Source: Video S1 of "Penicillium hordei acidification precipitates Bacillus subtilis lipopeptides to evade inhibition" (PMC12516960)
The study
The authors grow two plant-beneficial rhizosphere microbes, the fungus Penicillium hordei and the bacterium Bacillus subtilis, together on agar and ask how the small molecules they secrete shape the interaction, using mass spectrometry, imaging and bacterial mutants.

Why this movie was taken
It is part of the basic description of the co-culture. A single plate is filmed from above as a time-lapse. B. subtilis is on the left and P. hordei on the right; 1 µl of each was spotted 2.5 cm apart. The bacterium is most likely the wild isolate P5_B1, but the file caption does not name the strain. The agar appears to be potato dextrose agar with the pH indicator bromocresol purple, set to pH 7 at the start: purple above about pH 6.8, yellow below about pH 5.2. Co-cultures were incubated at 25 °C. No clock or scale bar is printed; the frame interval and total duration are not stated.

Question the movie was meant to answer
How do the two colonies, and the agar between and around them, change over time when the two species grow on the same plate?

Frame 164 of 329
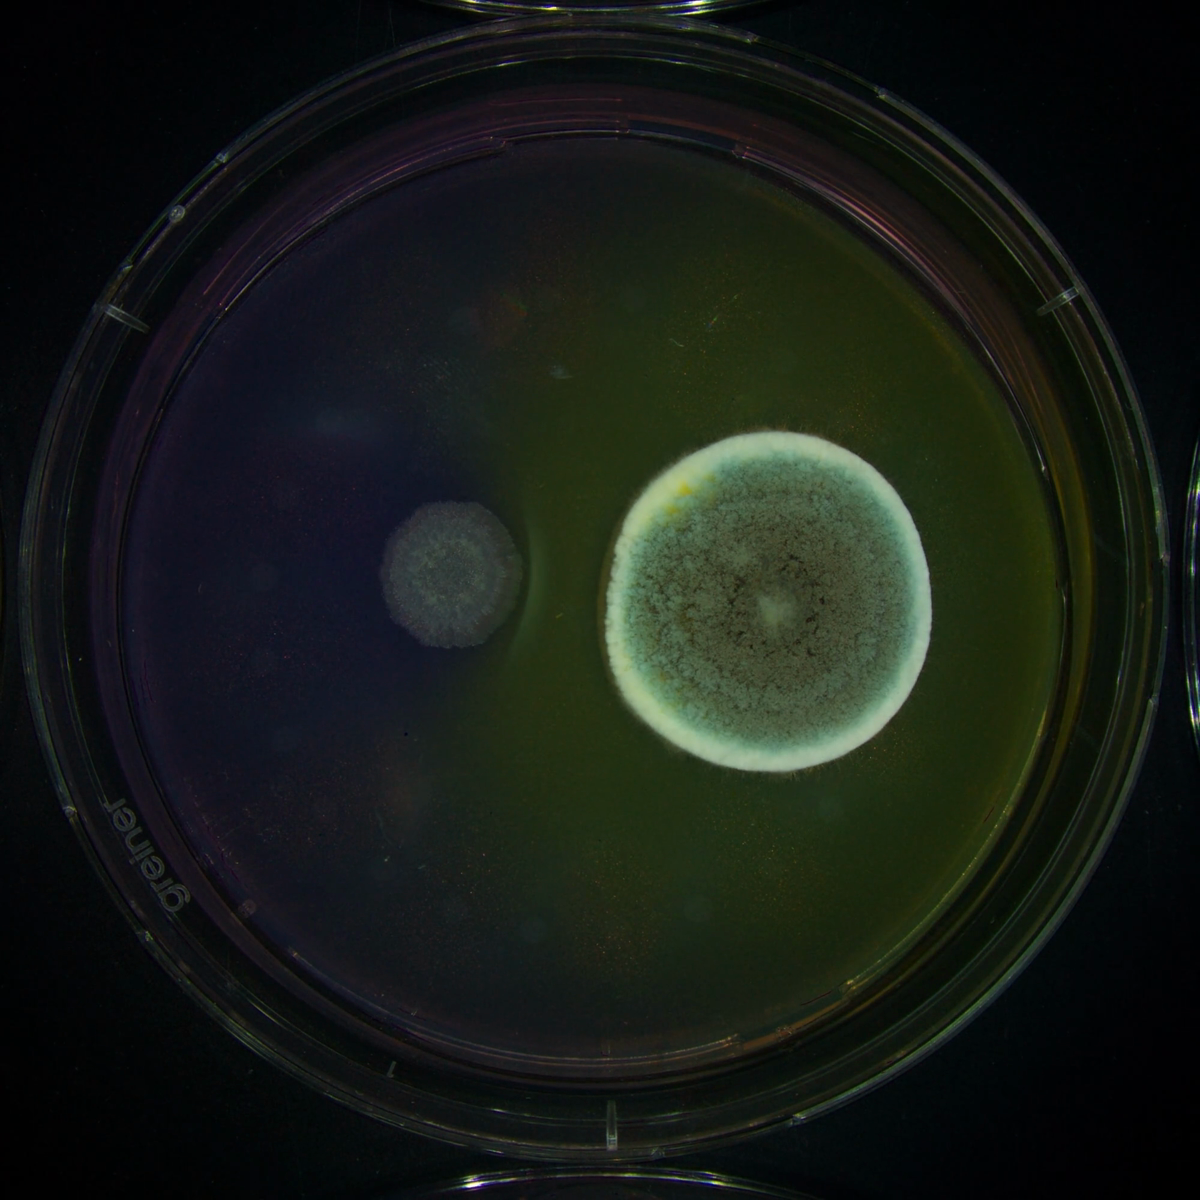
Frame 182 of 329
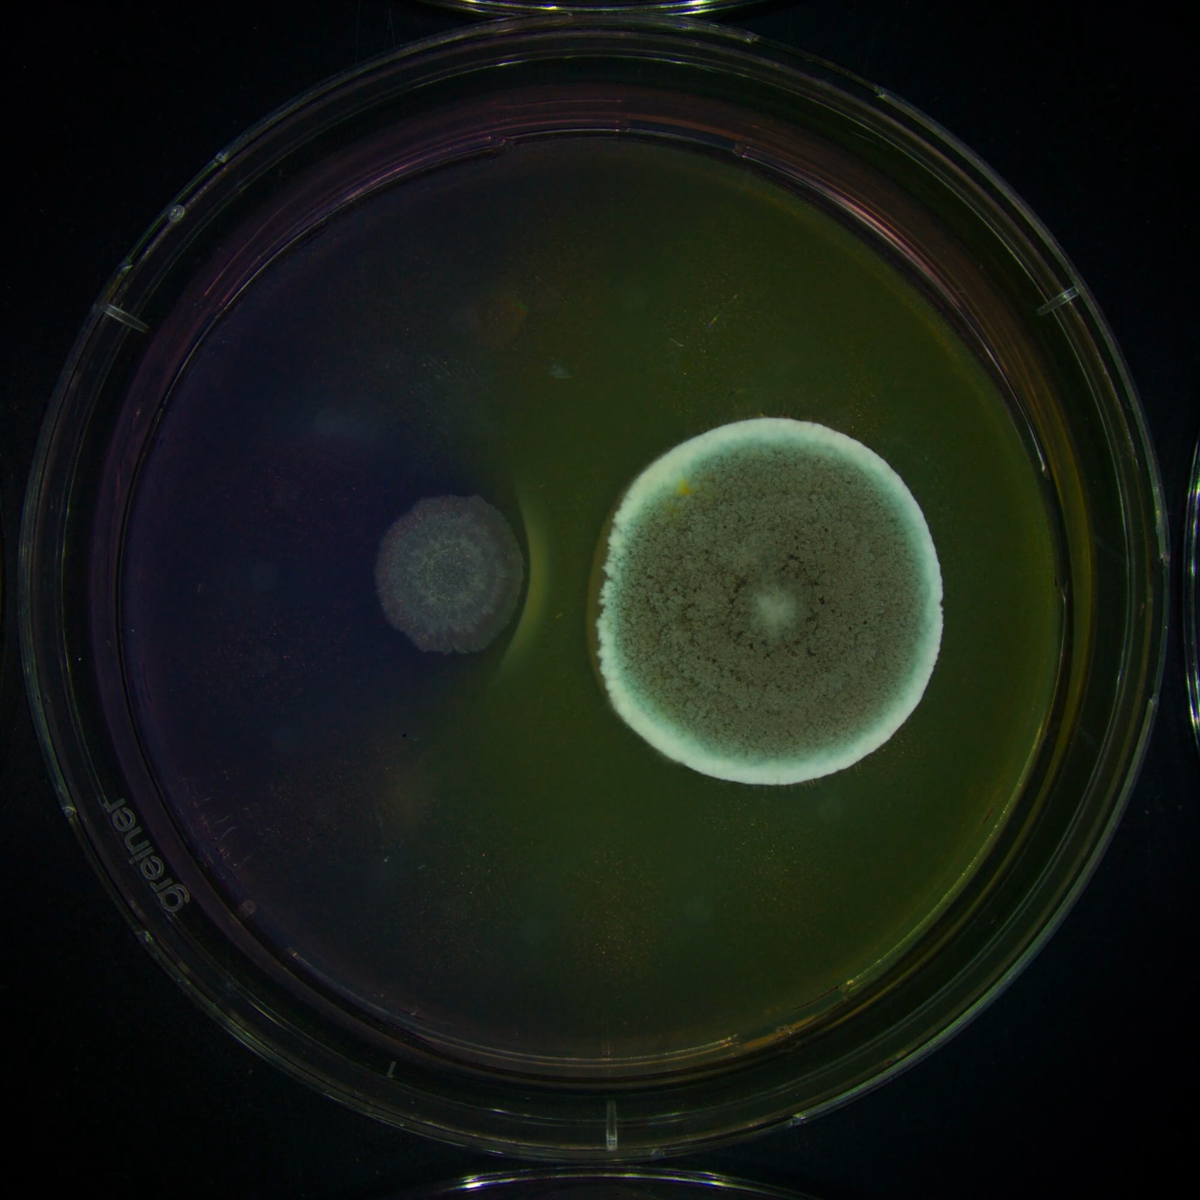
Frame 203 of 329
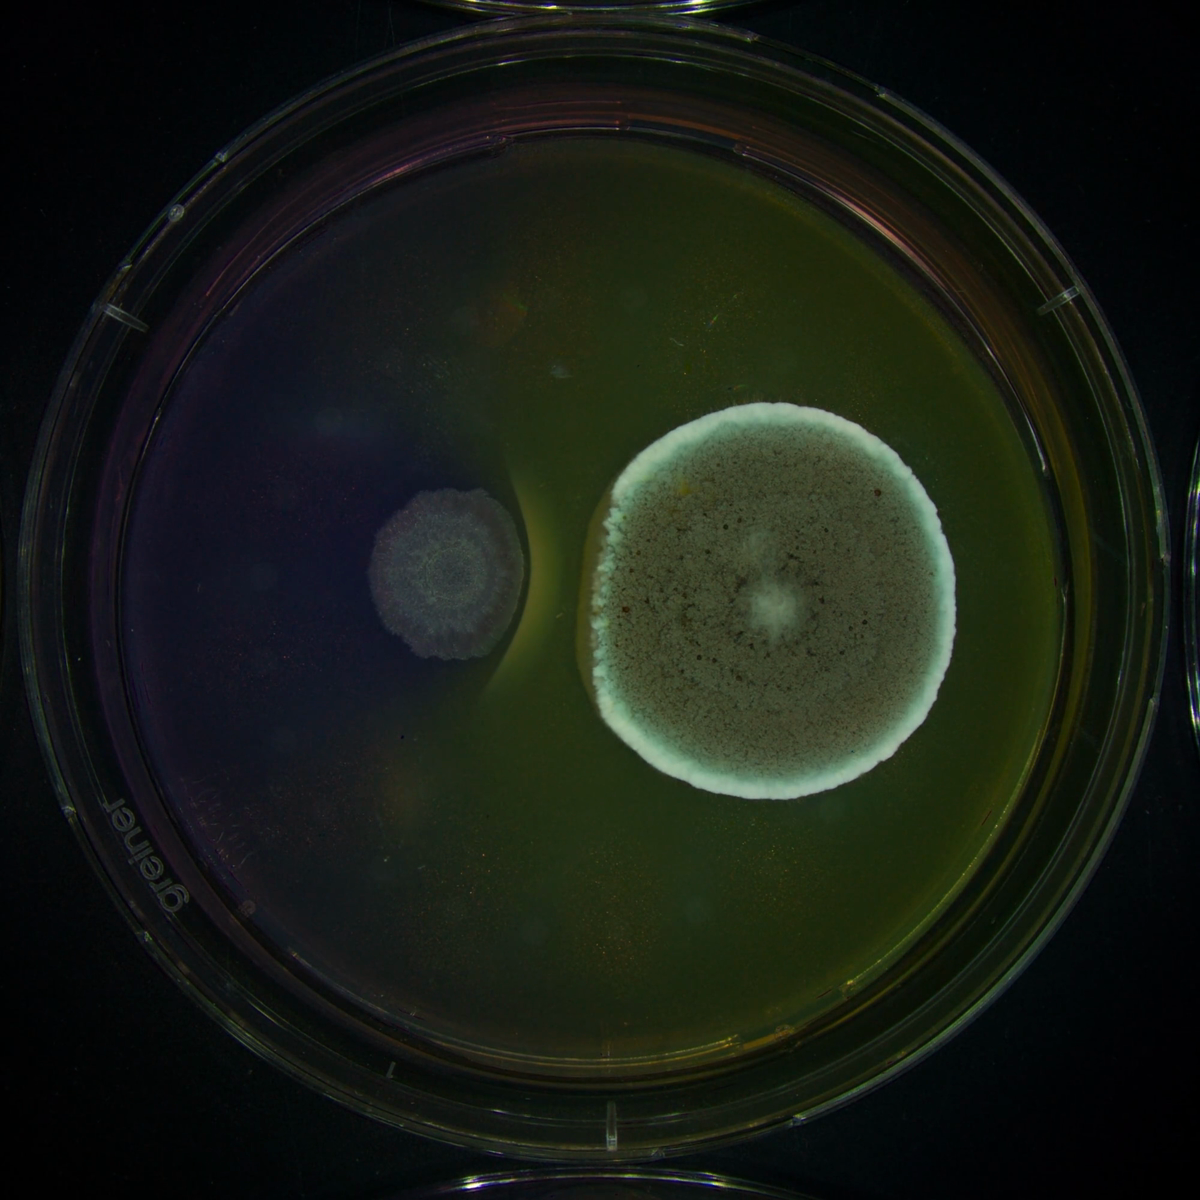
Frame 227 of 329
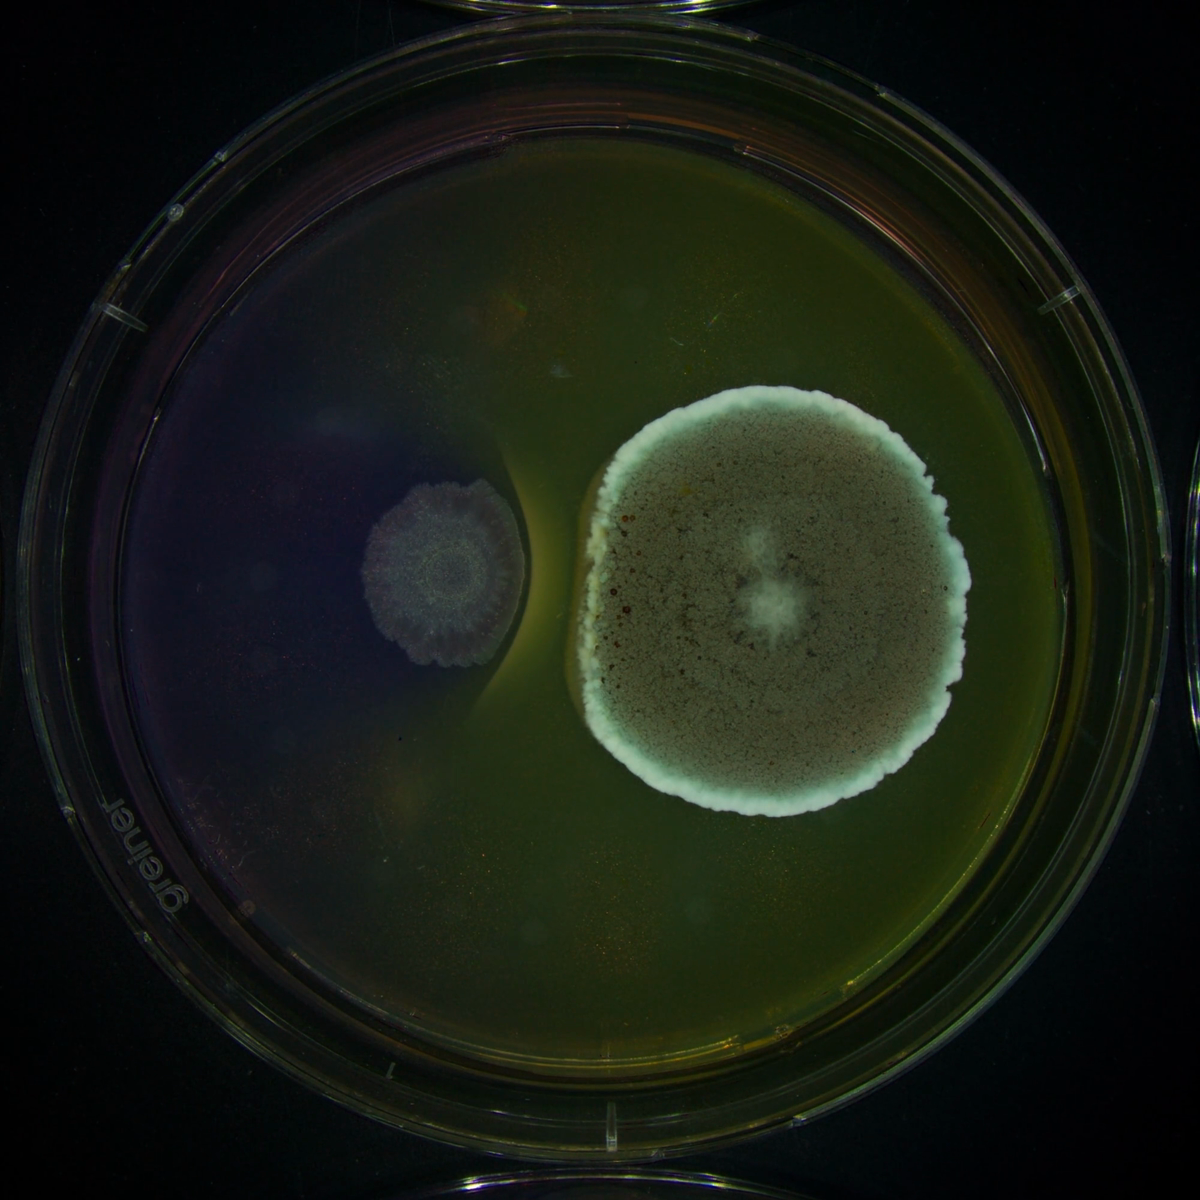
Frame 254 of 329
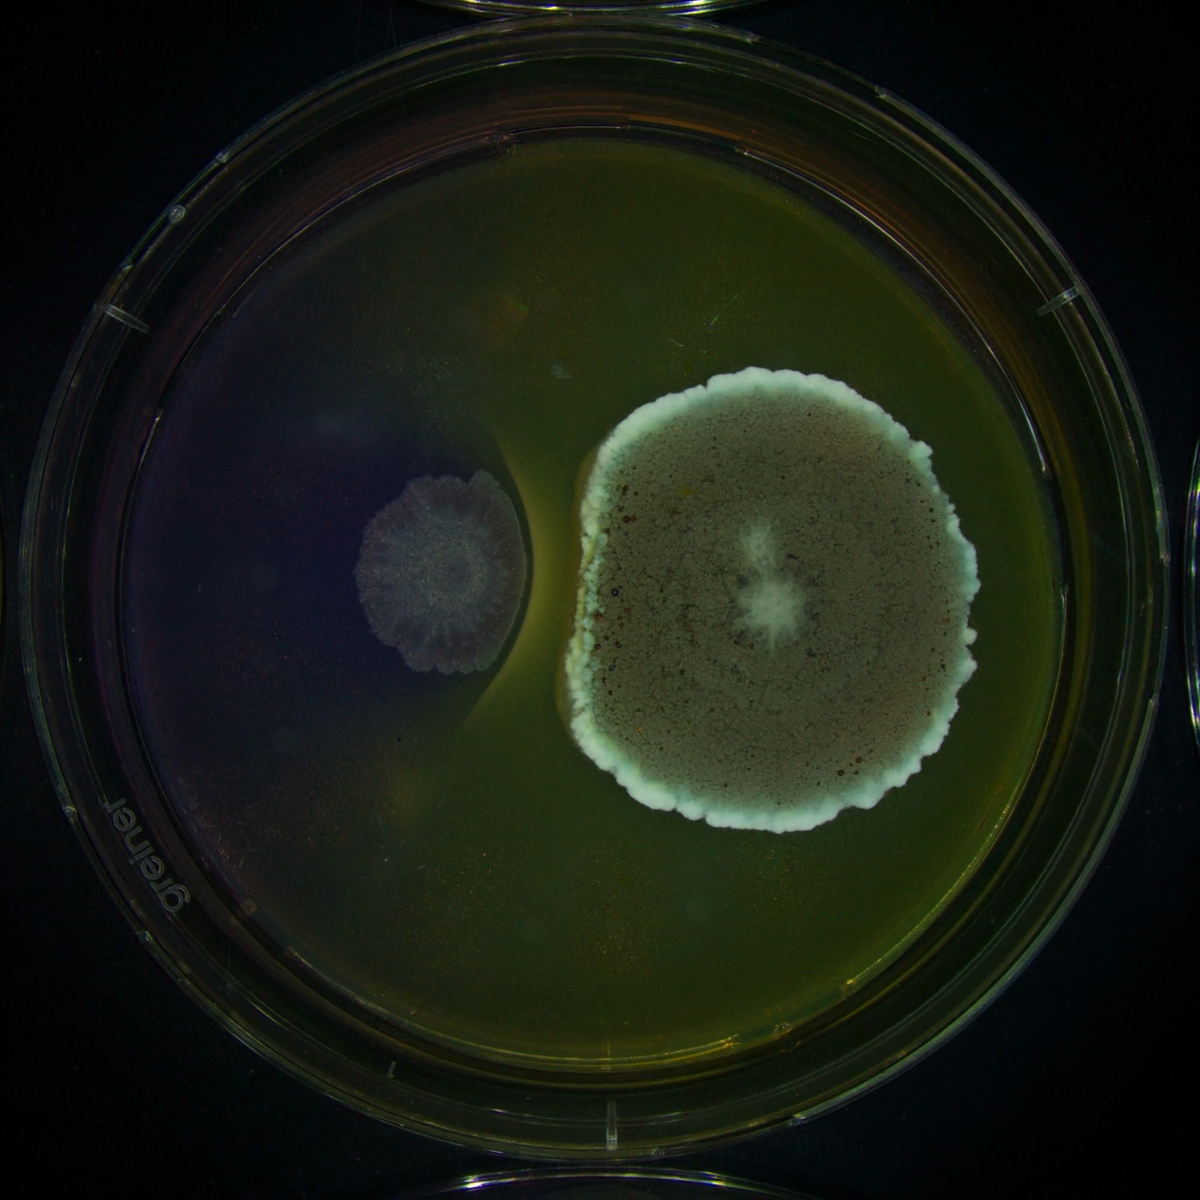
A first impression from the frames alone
B. subtilis keeps a less acidic zone while acid wraps around it. Seen: acid from P. hordei advances above and below the bacterium and shifts most of the plate, yet a sector around and behind the colony stays deprotonated to the last frame. The dye looks most strongly deprotonated near the colony and duller toward the dish wall. Inference: a passive diffusion shadow should not be least acidic next to the colony, so active neutralisation or acid uptake is likelier than simple distance. The colony's own early acid pulse and recovery shows it can reverse pH. Uneven lighting could exaggerate the gradient.

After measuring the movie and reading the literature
Bacterium neutralises its surroundings before fungal acid arrives
In both films of the study (one plate each), the pH dye around Bacillus subtilis shifts to less acidic than at the start before the mould's visible acid front arrives, and a shrinking wedge of agar behind the colony then stays less acidic while acid spreads round it.

Missing controls come first: no fungus-only, bacterium-only or killed-bacteria movie, no pH calibration, and one plate per strain. Fig S4A, the fungus alone on this dye, could not be opened. What follows is therefore a firm observation and an inferred cause.

The sector is real. As acid from Penicillium hordei turns most of the plate yellow, a wedge behind Bacillus subtilis stays close to its starting dye colour to the last frame. Points equally far from the fungus but to the sides turn acid by frames 185-289; those behind never cross the same threshold. The wedge shrinks from 39% of the dish at frame 119 to 11% at 329.

The stronger evidence is earlier than the first reader's window. In 2 of 2 movies, agar around the colony becomes less acidic than at the start while the visible acid front is still more than 150 px from the colony centre. At frames 45-51 the rise is similar behind, beside and in front of the colony: +0.083, +0.089, +0.069 in S1 and +0.045, +0.056, +0.044 in S2, against control rings of -0.017 and -0.038. Blue brightens while red darkens in both, unlike haze or concentrated dye. Neither distance nor an obstacle can lift the index above its start, so net base release or acid removal by the bacterium is the likeliest cause. Which chemistry, and whether traces of fungal acid or volatiles prompt it, is untested.

How far this holds the late sector is less certain. Diffusion without bacteria fails and a sink fits qualitatively, but a perfect barrier can leave a similar late sector, and the paper proposes the white line as a barrier. Against that as the whole answer, the halo comes about 100 frames or more before the line.

Video S2, a lipopeptide-less mutant, repeats both features weakly. Its halo fades to +0.013 by frames 100-106, its sector falls to 2.9%, and by frame 404 even that lies below the starting index. Fig 5A shows purple agar behind 4 of 4 strains at 12 days. The paper's sentence that bacteria without lipopeptides lack 'the ability to buffer the medium' looks too strong, although these data agree with reduced buffering.

The kind of behaviour is known: B. subtilis restricts the acid area of Aspergillus niger on the same dye, and its biofilms restore neutral pH through acetoin. Left as new are the timing, the equal spread on all sides, and the presence in one lipopeptide-deficient plate. Next: bacterium-only and fungus-only indicator films and an alsS mutant.

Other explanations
(a) Distance alone: free-diffusion model fails behind the colony and cannot give a rise; no fungus-only movie viewed; 0.03.
(b) Precipitate and colony as barrier (the paper's emphasis). For: at D=80 a perfect arc leaves 0.015 behind against 0.065-0.08 at top and bottom, so the late sector alone does not exclude it; the paper says terrestric acid halts at the precipitate, and S2, without a visible line, has the weaker sector. Against: the halo precedes the line by about 100 frames or more; S2 still has a sector; barrier models give no maximum of pH at the colony; the paper also reports the acids nearly to the far edge of the colony. Main cause of the late sector 0.25; contributor 0.5.
(c) Optical artefact or dye concentrated by water loss: lighting removed by baselines and controls. More dye should not brighten blue, and haze should not darken red; blue rises and red falls in both movies. 0.05.
(d) Fungus secreting less acid on that side: the paper reports more acid in co-culture; 0.02.

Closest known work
PMC11130161 (opened): nearest. B. subtilis restricts bromocresol-purple acidification by Aspergillus niger on LB; more acid with a srfAC mutant. Same dye and outcome; differs in fungus, medium and explanation (spreading, surfactin), with two-day plates.
PMC10936434 (opened): B. subtilis biofilms acidify then return to neutral through acetoin; ammonia-synthesis deletions had no effect. No fungus.
PMC11942934 (opened): Cupriavidus makes medium alkaline against Sclerotinia, independent of acid use.
PMC12516960 (source, opened in passages): shows the purple sector without analysing it.
Left as new: the halo's timing before the visible acid front, its equal spread on all sides, and its weaker presence in a lipopeptide-deficient mutant.

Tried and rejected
Uneven lighting: per-position baselines and controls. Index choice: blue/red and blue fraction agree. Free diffusion: fails behind the colony. Perfect barrier: cannot give the early rise, not excluded for the late sector. Models clamp acid at the fungal edge, use approximate fungal radii (brightness-based radius shrinks as the colony darkens) and ignore buffering: illustrations only. Early acid pulse: too small to lean on. S2 strain: text cites the video for both lipopeptide-less mutants; no red centre as in srfAC dppsC, so sfp is likelier; inference.

